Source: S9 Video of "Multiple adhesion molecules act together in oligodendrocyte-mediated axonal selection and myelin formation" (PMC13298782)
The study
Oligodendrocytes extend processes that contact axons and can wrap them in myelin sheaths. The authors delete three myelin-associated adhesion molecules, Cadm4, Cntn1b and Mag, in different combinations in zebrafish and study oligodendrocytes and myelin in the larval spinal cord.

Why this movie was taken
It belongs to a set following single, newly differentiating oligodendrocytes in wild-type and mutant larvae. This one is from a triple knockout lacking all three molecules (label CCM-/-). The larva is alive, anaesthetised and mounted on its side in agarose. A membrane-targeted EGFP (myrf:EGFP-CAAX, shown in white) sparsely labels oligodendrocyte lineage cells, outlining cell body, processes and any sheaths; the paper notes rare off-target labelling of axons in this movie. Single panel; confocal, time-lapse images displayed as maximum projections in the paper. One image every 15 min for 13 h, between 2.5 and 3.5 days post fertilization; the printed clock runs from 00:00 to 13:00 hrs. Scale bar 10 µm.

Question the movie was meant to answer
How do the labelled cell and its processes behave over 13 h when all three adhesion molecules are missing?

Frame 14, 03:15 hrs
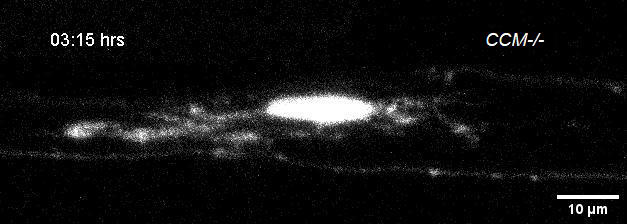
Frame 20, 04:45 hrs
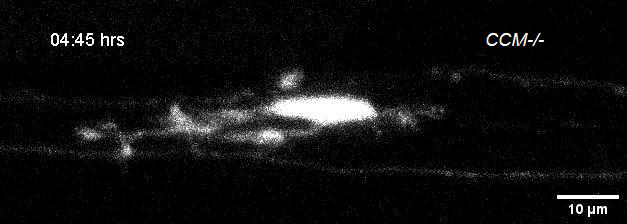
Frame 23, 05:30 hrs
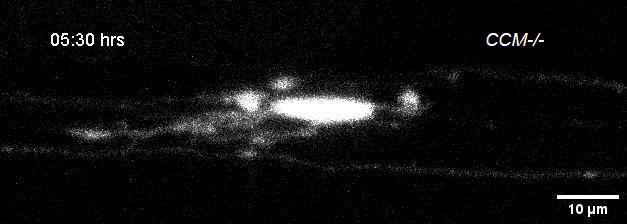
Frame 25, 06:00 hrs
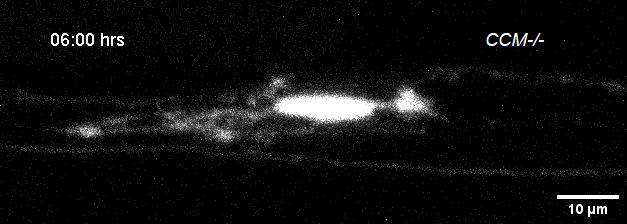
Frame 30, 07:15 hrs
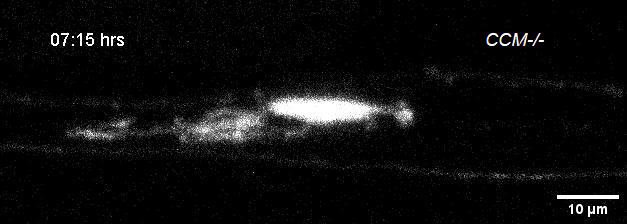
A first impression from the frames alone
A short phase of compact membrane bulbs marks a switch from fine exploratory arbor to a simplified arbor. Seen: before about 04:30 the cell mainly shows fine strands, diffuse meshwork and twigs. Between 04:45 and 06:15 compact bodies of about 3-6 µm appear around the soma: on the lower rear strand (largest at 05:00), above the soma (04:45, nearly gone at 05:00, two-lobed at 05:45), at the rear (05:15-05:30) and ahead (05:30-06:30). After about 06:45 long twigs are no longer evident, the front is a short bulb or fork, and most membrane lies in the rear patch and distal clump. Inference: this may be one coordinated change, such as collective retraction, a cytoskeletal switch or the failed end of a sheath-forming window, and not the random cycling described in the notes. Interestingly, the notes place short lumpy segments in the wild-type cell at 05:00-06:00, so the same developmental step may start here and then fail.

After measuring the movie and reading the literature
Membrane bulbs during a mutant cell's failing retraction
In one cell lacking three adhesion molecules, membrane lumps at four places around the cell body grow larger and brighter for about an hour and a half, but not more numerous, while its branches are already being withdrawn and about five hours before it breaks up; the paper marks three of them in a figure.

What could not be tested comes first. A coordinated switch would need several stage-aligned cells, finer sampling and cytoskeletal or calcium reporters. There is one cell here, imaged every 15 minutes, and the only other triple-knockout movie opened (S5) is too high in contrast to serve as a good control.

The cell lacks Cadm4, Cntn1b and Mag and dies near the end. Bulbs of about 3-6 um are present at all four named sites: lower rear strand (frames 20-22), above the soma (20, then 23-25), rear end (22-23) and ahead (23-30). Background and a labelled axon show no matching change.

They do not become more frequent. Transient bodies number 2.00 per frame before the window and 2.14 within it, and leaving out frames crossed by an axonal growth cone keeps the earlier value at 2.0. They do become bigger and brighter: total area doubles to 32.0 um2, and bodies above a peak of 140 are absent before frame 20 but present from frame 21 to 34. That part favours the first reader. However, the front arbor had already shrunk from 104 to 22 um2 by frame 21, before its bulb formed, and movement declines smoothly as in wild type. Four of five other movies also show more transient-body area at these clock times, S4 the reverse, but clocks are not aligned to differentiation.

The front bulb grew after visible front twigs had gone, while rear signal fell and later recovered (r about -0.9, total within 4-7%). Time-shifted controls reach -0.79 to -0.87, two other movies show -0.72 to -0.85, and the images are saturated projections, so sharing of one membrane pool remains a lead.

The best reading, about 65% likely, is large stub-like or failed nascent sheath bodies during progressive retraction, about five hours before the cell breaks up. Contact with axons was not seen. The source paper describes this movie as sheaths that form, quickly retract, then disintegrate, and Fig 3A shows this cell at 05:30 with arrowheads on three of the bulbs, unexplained in the legend. It reports sudden retraction in 13 of 23 such cells; here the front loss was gradual. Transient ensheathment followed by a stabilization phase is known in normal cells (PMC10198724). What remains new is a time course in one cell, of modest interest.

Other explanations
1. Coordinated switch or shared trigger (about 15%). For: four sites within about 1 h, area doubled, bright class confined to frames 21 and later. Against: count flat, serial onsets, front loss and motility decline begin earlier. Needed and not possible here: several stage-aligned cells and finer sampling.
2. Exchange of a limited peripheral membrane pool (about 12% as main cause; can coexist). For: r about -0.9, frame-to-frame r -0.41 to -0.79 depending on region, total within 4-7%. Against: circularly shifted controls also reach -0.79 to -0.87, so smooth trends alone give much of it; S6 and S7 show -0.72 to -0.85 in levels, S7 -0.46 frame to frame, S6 about 0; saturated maximum projections do not conserve intensity; exchange with the soma is unmeasurable.
3. Early death blebbing (about 6%). For: later death; bright soma area falls from 53 to 43 um2 over frames 11-26. Against: bulbs regress and the cell stays intact for about 5 h. No death reporter.
4. Focus, display or drift artefact (about 2%): axon control steady, bulbs local.

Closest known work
Nearest: PMC13298782 (source, opened in passages): same cell, three bulbs arrowheaded, retraction then death reported. Left over: only the time course (flat count, larger and brighter bodies, serial sites) and the rear/front opposition, in one cell.
PMC10198724 (opened in passages): normal zebrafish cells repeatedly form and lose short ensheathments for about 4-8 h, then stop adding and enter stabilization and loss; about 75% are lost before peak; the authors think the same membrane is reused. Same general step; differs in normal cells, 5 min sampling, no round bulbs reported in the passages read.
PMC6805957 (opened in passages): cntn1b/mag mutants, slower sheath growth and altered retraction; not this triple mutant.
PMC8335399 (review, opened in passages): premyelinating cells without axon contact degenerate.
PMC3267745 (opened in passages): continuous process extension and retraction in culture.
Abstracts only: PMC3676349 (process retraction without death in vitro), PMC7523326, PMC6912162.

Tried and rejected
- Compact-fraction index: gradual, overlaps other movies.
- Motility step at the window: none; gradual decline, also in wild type.
- Front bulb built from visible front twigs: rejected on timing.
- Soma drift as cause of the rear/front opposition: soma-relative regions keep it.
- Frame 6 body as an early cell bulb: withdrawn, it coincides with a passing axonal growth cone.
- S8 rear/front control failed (background strip overlapped the cell) and is not used, so that control is missing for the other dying cell.
- S4 and S5 counts are weak because of inverted display.

